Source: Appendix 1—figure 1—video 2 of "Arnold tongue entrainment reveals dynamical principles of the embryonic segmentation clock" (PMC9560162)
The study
The authors culture posterior presomitic mesoderm from E10.5 mouse embryos as a flat explant ("2D-assay") in a microfluidic chip. They give timed pulses of the Notch signalling inhibitor DAPT, or of DMSO as control, and follow the rhythm of a signalling reporter.

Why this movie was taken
It is a control sample, given DMSO pulses every 170 min (30 min each) and no DAPT. All three panels show the same explant. Left: LuVeLu, a Venus reporter of Notch signalling driven from the Lfng promoter (grey, confocal). Middle: local oscillation period from pixel-by-pixel wavelet analysis, colour scale 100 to 250 (min; dark purple short, yellow long). Right: local oscillation phase, colour scale -3 to 3 (presumably radians); the paper defines phase 0 as the oscillation peak. The flat background in these two panels is masked. The small square at top left, empty or filled, probably marks the pulses, but this is not stated. One image every 10 min; printed clock 00:00 to 19:50 hh:mm. Scale bar 150 µm.

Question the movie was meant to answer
How are reporter signal, oscillation period and phase distributed across the tissue, and do they change with time, without DAPT?

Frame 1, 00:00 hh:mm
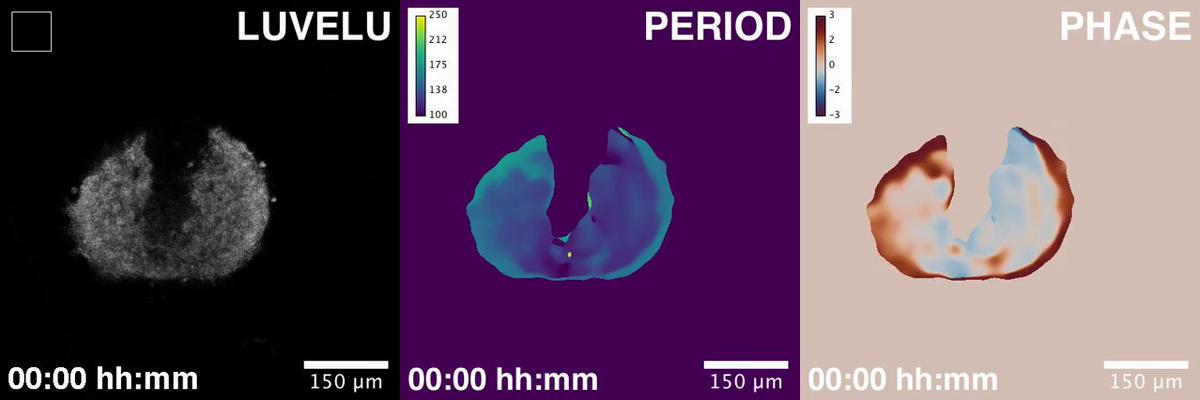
The explant is posterior presomitic mesoderm (PSM), the tissue that forms somites, and each of its cells carries a segmentation clock. From other work, Hes7 represses its own gene and Lfng with a delay, so transcription cycles roughly every 2 to 2.5 h in mouse. Notch signalling, which Lfng modulates, couples neighbouring cells so that they cycle together. Cells slow as they leave the posterior state, which makes activity sweep from posterior to anterior; in flat explants that usually means from centre to periphery (PMC4752819). DMSO pulses leave Notch intact, so this control should show the clock's own behaviour and whether the pulsing regime alone disturbs it.

At the start, LuVeLu is on across both arms of a horseshoe of tissue and weak in the cleft between them, which probably holds little cycling PSM. Most cells are close to their peak, with phase near 0: cells along the inner flank of one arm are just before it, while much of the outer rim is well past it, toward the trough. Period is about 120 to 135 min inside and nearer 160 to 170 min in parts of the rim. Wavelet estimates are least certain at the start of a recording and along tissue edges, so the rim's longer period is not yet evidence of slower cells.

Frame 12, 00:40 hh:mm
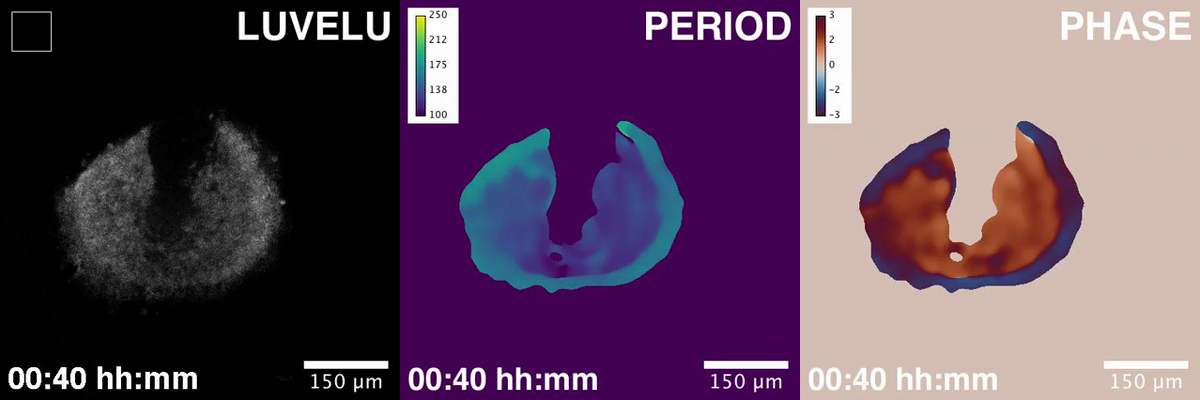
The PSM cells come off their peak together: much of the interior advances from near 0 to roughly 2 rad in 40 min, as a cycle of 125 to 145 min predicts, and LuVeLu there dims by about a fifth to a quarter. Known feedback would explain this: accumulated Hes7 represses the Lfng promoter while the unstable Venus decays. Neighbouring cells keep similar phases, and one arm stays slightly ahead of the other, so they are coordinated but not perfectly synchronous.

The rim passes through the trough and starts a new cycle on the phase map, with a longer period, about 150 to 175 min, that now forms a nearly continuous border. Phase climbs smoothly outward into it, so the map shows a lead of about 1.5 rad, not a lag. That is the wrong direction for slowing peripheral cells, which should fall behind. The explant is also spreading outward, probably as edge cells crawl over the substrate; cells entering previously empty places raise the signal there, and such a rise can pass for a long, early cycle. The rim's true rhythm therefore remains open.

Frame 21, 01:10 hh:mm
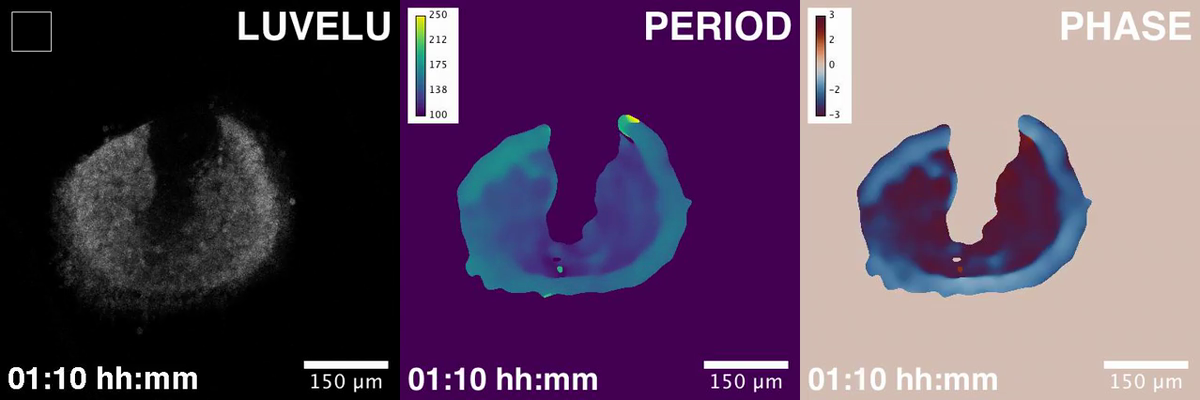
The PSM cells of the interior reach the trough of their cycle: phase moves from roughly 2 rad to about 3, and some cells wrap past -3 into a new cycle. That is about the advance their local period of 120 to 135 min predicts for 30 min. Hes7 repression of the Lfng promoter is probably near its maximum here. LuVeLu still remains clearly visible, so the rhythm seems to ride on a sizeable baseline of reporter, and phase marks relative rather than absolute lows.

The arm that lagged has nearly caught up, which fits its shorter period; Notch coupling could help, but this movie does not test that. Rim phase climbs from about -2.7 to between -1.9 and -1, and LuVeLu brightens by roughly a quarter along the outer flanks of both arms while the interior stays flat. Spreading cells are filling that strip at the same time, so the brightening cannot be credited to the clock alone. The very long period at one arm's tip is probably an edge artefact.

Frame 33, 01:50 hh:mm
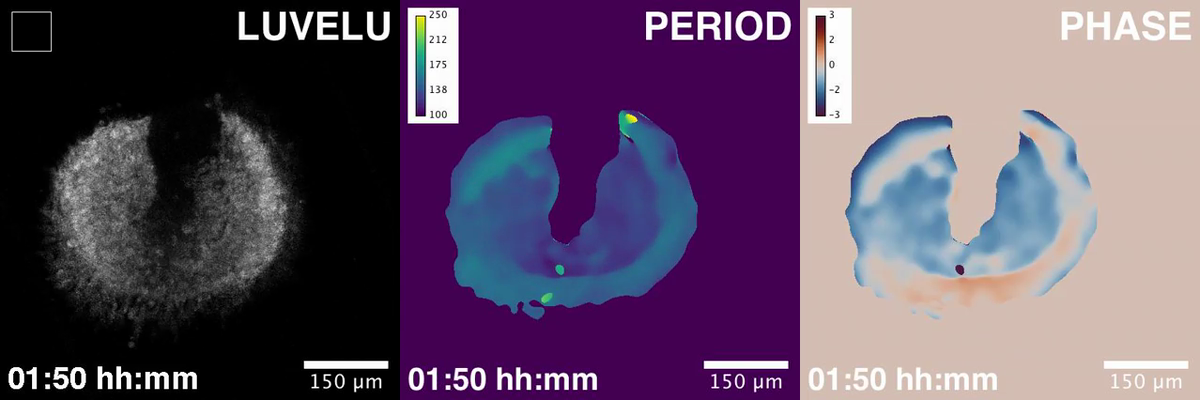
The PSM cells of the interior leave their trough and begin a new rise together, moving from about ±3 to roughly -1.1 rad in 40 min, close to what a 135 min rhythm predicts. LuVeLu brightens across both arms, so the reporter itself supports this recovery. The likely cause is that unstable Hes7 has been degraded, freeing the Lfng promoter, with Notch input helping reactivation.

Much of the rim reaches phase 0, first opposite the cleft, where cells are now slightly past it. There LuVeLu does crest about now, at a low level, so this small lead over the arms looks genuine. The arms' outer flanks are bright and have gained much more LuVeLu than the interior since 01:10, but arriving cells contribute, so their early phase is less secure. The mapped lead of the rim has narrowed to about 1 rad on the flanks and somewhat more opposite the cleft.

The explant keeps spreading. Newly occupied margins of the arms show phases near the trough and somewhat shorter periods, while the slow band stays close to the explant's starting outline instead of moving out with the edge. A band of slow cells should have been carried outward, so the values there are probably distorted by cell arrival.

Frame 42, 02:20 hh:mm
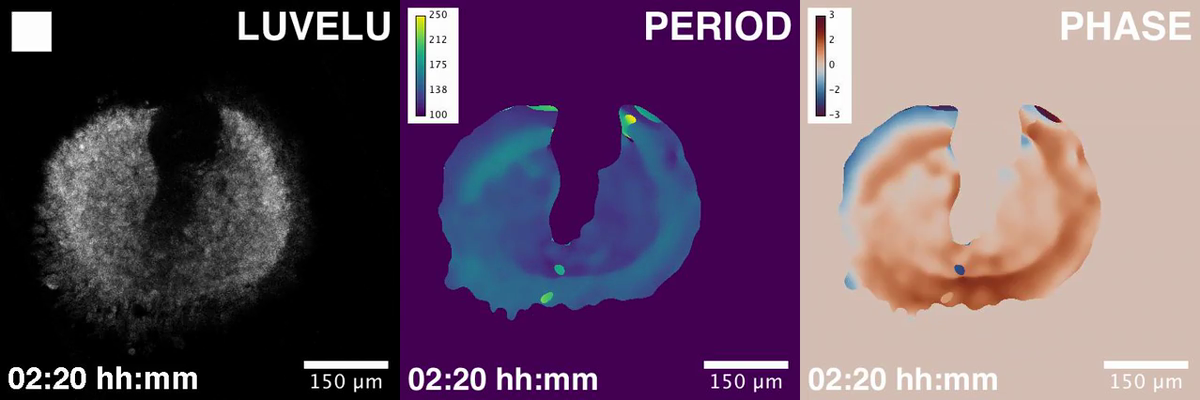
The interior PSM cells reach and just pass their next peak together, moving from about -1.1 rad to 0.4 or 0.5, and LuVeLu crests across both arms near 02:10. They were also near phase 0 at the start, 140 min ago, so they have completed about one cycle, at the pace their local period of 120 to 135 min predicts. Lfng promoter activity probably peaks slightly before the reporter, because Venus needs time to be made and mature, so Hes7 repression may already be building. A small patch on one arm's inner flank is still just before its peak.

The rim also moves on, to about 1 rad on the flanks and 1.5 to 2 rad opposite the cleft, so its mapped lead keeps shrinking. On the flanks LuVeLu crests near 02:10 with the interior, not before it, which suggests that those cells were in step all along and that their apparent lead came from tissue spreading in. Opposite the cleft, LuVeLu crested some 20 min earlier, a real lead. The outermost margin of one arm is still before its peak, though spreading makes that edge unreliable.

The marker has just filled, probably signalling a DMSO pulse. The interior had already reached its peak, so this pulse did not trigger the rise.

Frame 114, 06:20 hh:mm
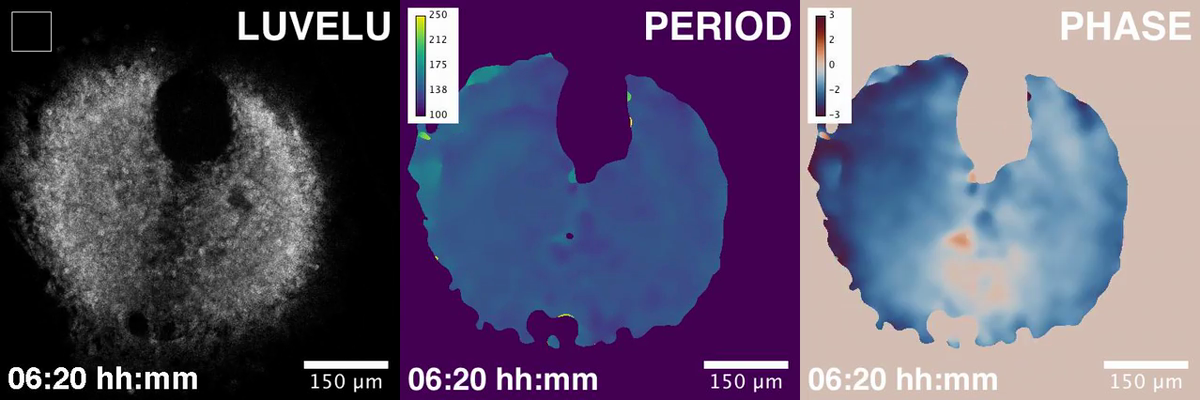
The PSM cells keep running their own clock: after four hours, much of the interior is again rising toward a peak, at roughly -1 to -1.5 rad, as about 1.7 cycles of 135 to 140 min predict. The next marked pulse, 170 min after the last, began at about 2 rad on the falling side instead of near the peak, so DMSO shows no sign of entraining the clock.

The main change is spatial. The slow rim has faded, leaving period near 135 min almost everywhere. Probably it was never a population of slow cells: the band stayed on the explant's starting outline while tissue spread well beyond it, and LuVeLu there crested near 04:30 along with the interior, about 140 min after its previous crest. Cells opposite the cleft now lead, near phase 0, while the outer flanks lag, one at -2 to -3 rad, so peaks sweep outward, the order expected if cells slow as they leave the posterior state.

The explant is about a fifth wider, and LuVeLu-positive tissue bridges the cleft's inner part, by cell movement, renewed expression or both.

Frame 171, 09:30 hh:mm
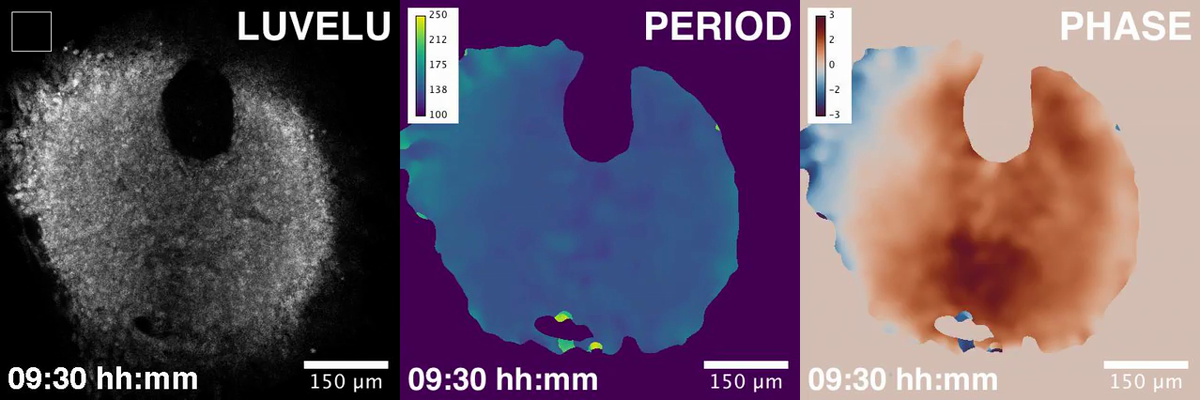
The PSM cells complete a cycle and start another, with activity sweeping outward as a phase wave. Cells opposite the cleft peak again about 135 min after their last peak and are now near the trough, at about 2.5 rad. The peak has meanwhile passed through the interior to the flank of the slower arm. This is a wave of timing rather than of moving cells: the peak covers roughly 300 µm in little over an hour, while the tissue itself creeps outward at about 10 µm per hour. The movie does not show whether cells pass the timing on or simply peak in sequence.

That arm's outer flank runs at about 150 to 165 min and now lags the leaders by roughly 4 rad, up from about 2.5, so its gradient is steepening. The other flank lags only about 2 rad. Slowing of cells leaving the posterior state would explain this, though outward spreading may contribute at the edge.

The pulse at 08:00 met most interior cells near their trough, later in the cycle than the two before, as an unentrained clock of about 135 min predicts.

LuVeLu-positive tissue fills much of the dim midline and phase runs smoothly across it, so the arms now behave as one field.

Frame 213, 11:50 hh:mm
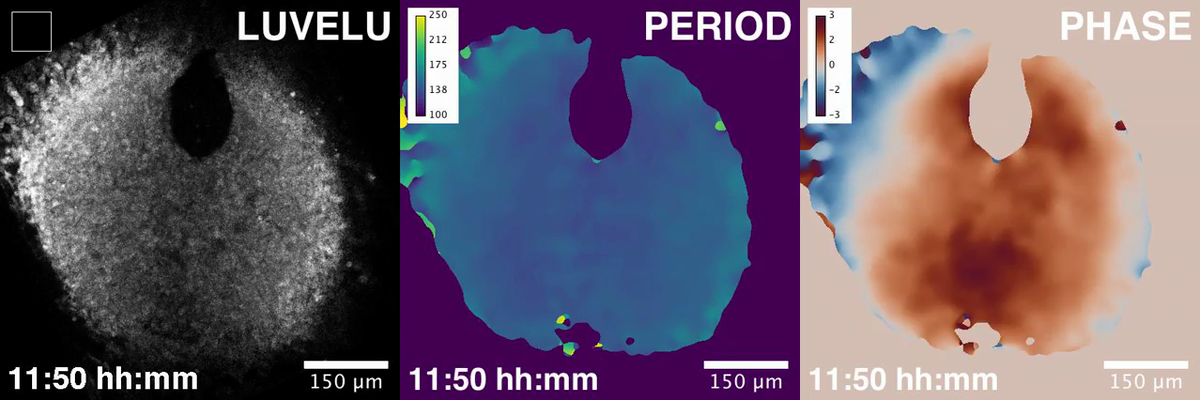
The PSM cells complete one cycle, yet the tissue is not back in the same state: its centre keeps time while its edges fall further behind. Cells opposite the cleft reach their trough and peak and return near the trough (about 2.5 to 3 rad), confirming a local period near 140 min. The slower arm's outer flank, at 150 to 170 min, now lags them by roughly 5 rad, up from 4. The other flank lags by about 3, up from 2, so the gradient is becoming more symmetric. LuVeLu agrees, dim in the middle and bright along the flanks nearing their peak. Slowing differentiation of peripheral cells is a likely cause, though Notch coupling still keeps neighbours' phases smooth, probably.

Cells beside the cleft also peak early, making the wave's origin less compact.

This pulse met most of the interior on its rise, before its peak. The four marked pulses have now sampled widely different phases without a visible jump, supporting a clock unaffected by DMSO.

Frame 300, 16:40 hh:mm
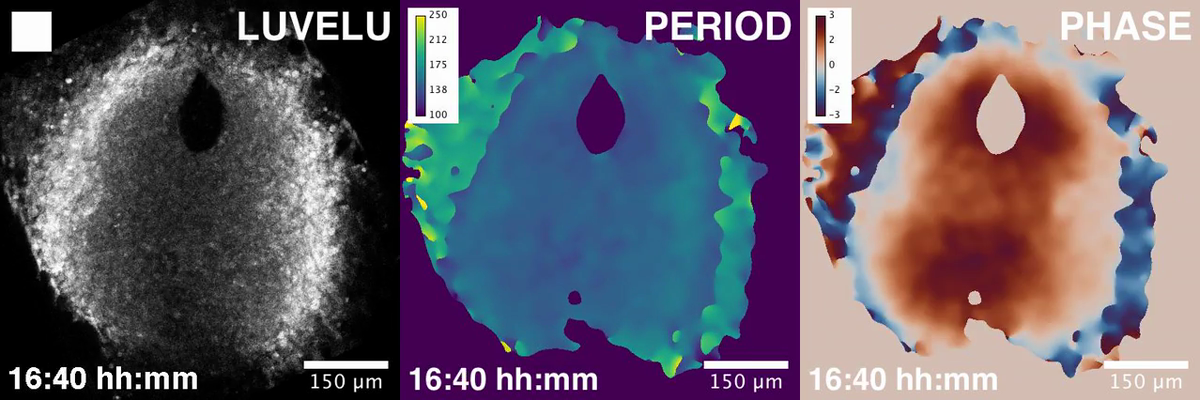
The PSM cells inside complete two more cycles in 290 min, keeping a period near 140 to 145 min, while cells along both flanks slow sharply. The outer bands now read mostly 170 to 210 min. From the leaders to the bright inner flanks phase falls smoothly by about 3 rad; across a sharp step into the margin it then drops further, to roughly a full cycle in the slower arm and about 5 rad in the other. LuVeLu is bright where inner flank cells peak and weaker in the slow margin, where the last clear crest came near 14:30 and the reporter has mostly fallen since.

Such slowing precedes oscillation arrest and segmentation in the embryo, so these cells are probably differentiating. Wavelets assign a period even to weak rhythms, so with no new crest in the margin, the step more likely marks cells near arrest than cells cycling steadily at 190 min.

The arms have joined around the cleft, and cells there lead together with those opposite, giving the outward wave two early zones. The pulse at 13:40 found the midline back near its peak, so five pulses have stepped through the whole cycle, and the newly marked one meets it falling toward its trough. A centre still near 140 min rather than 170 argues strongly against entrainment by DMSO.

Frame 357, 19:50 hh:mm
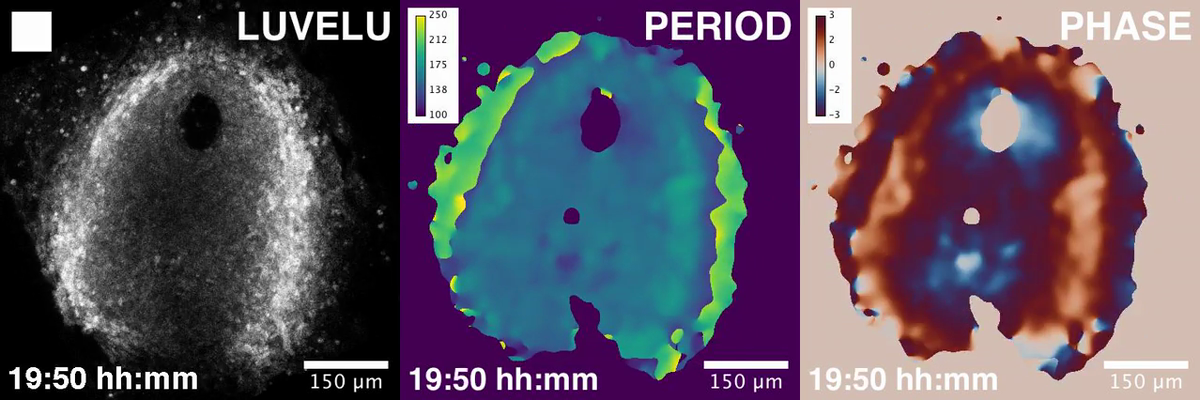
The PSM cells go on cycling, but slowing now reaches into the interior. Cells beside the cleft peak near 18:00 and are already rising toward the next peak, at about -2 rad, a pace near 140 to 145 min. Cells between the two early zones advance to only about ±3, implying about 155 min, and the period map there has lengthened too. Inner flank cells take roughly 160 to 170 min to return to just past their peak. This fits gradual loss of the posterior state, though culture ageing could contribute.

LuVeLu contracts to a bright band along the flanks, and the slow margin (about 200 to 225 min) thins while scattered weak cells remain outside. In that margin LuVeLu falls by more than half without a clear new crest, although the tissue there hardly moves, so these cells are probably ending oscillation and switching off the reporter rather than retreating. The margin's mapped period then describes a fading signal more than a slow clock. Gaps along the midline reopen near the trough, so they probably mark signal below the mask threshold.

The new pulse met the midline about 0.8 rad later in its cycle than the last, cells beside the cleft about 1 rad later, and inner flank cells only about 0.5 rad later, because slowing brings their period close to the pulse interval. No common phase is held, which argues against entrainment.

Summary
Each posterior PSM cell runs a segmentation clock. From other work, delayed Hes7 feedback drives it and Notch coupling keeps neighbours in step; LuVeLu reports its Notch-dependent output. At the start, interior cells cycle almost together at about 120 to 140 min: they peak near 00:00, reach their trough by 01:10 and peak again near 02:10. A rim mapped as slower and leading is probably an effect of tissue spreading, because LuVeLu on the flanks crests with the interior.

As the explant spreads, mapped period becomes nearly uniform, near 135 min, by 06:20. Cells opposite the cleft lead and the flanks lag, so activity sweeps outward as phase waves. The lag then grows: by 11:50 one flank trails by about 5 rad, and by 16:40 by roughly a full cycle, though part of that lies across a sharp step into a margin with no clear new crest. Outer bands read 170 to 210 min while the interior stays near 140 to 145 min. By 19:50 much of the interior has slowed to about 155 min, and LuVeLu is concentrated along the flanks. Gradual differentiation of peripheral cells probably explains this. This movie has no differentiation marker, but in the study's own Mesp2-GFP control the reporter lights up in bands along the flanks by about 16:00.

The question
The movie answers clearly, for one explant, that all three readouts vary across the tissue and change with time without DAPT. LuVeLu goes from broad expression (00:00) to flank bands (19:50). Period goes from near uniformity (06:20) to slow flanks and a lengthening interior (16:40, 19:50). Phase goes from near-synchrony inside to a steep centre-to-edge gradient (11:50, 16:40).

Whether DMSO pulses leave the clock untouched is answered only partly. The midline drifted later by about 1.5 rad per pulse, stepping through a whole cycle in the first five, and still drifted by 0.8 rad between the last two, which argues against entrainment. The control pulsed every 130 min lengthens just as much, to about 160 min in its inner tissue, so the late slowing is not a pull toward 170 min. Without an unpulsed explant, subtler effects remain possible. Early and late wavelet values and spreading edges are least reliable.

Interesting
1. The early slow rim is probably not biology. Its long-period band stays on the starting outline while the edge spreads about 100 µm beyond it, flank LuVeLu crests near 02:10, 04:30 and 06:40 with the interior, and a DAPT-treated explant shows the same fixed ring. Confidence is fairly high. Nuclear tracking with single-cell periods would settle it. The small lead opposite the cleft, by contrast, is present in LuVeLu itself from the first peak.

2. Two early zones emerge, opposite and beside the cleft (11:50 to 19:50). They may be two pockets of cells retaining a posterior state; in reaggregated PSM, wave centres express Brachyury strongly (PMC4752819). The pattern is clear; its meaning is a guess. Staining for Brachyury and Fgf8, or cutting the zones apart, would test it.

3. Flank cells become brighter as they slow. Beside one arm, LuVeLu shows successively brighter peaks near 09:10, 11:40, 14:20 and 16:50, about 150 to 160 min apart; slightly further in, intervals stretch from about 130 to 200 min. In zebrafish, cycles of single PSM cells commonly lengthen and rise together before arrest (PMC11643631), but cell arrival and thickening could also add signal here. Confidence is moderate. A constitutive nuclear marker for normalisation plus a Mesp2 reporter in the same explant would test this; sustaining Wnt or FGF signalling should delay it.

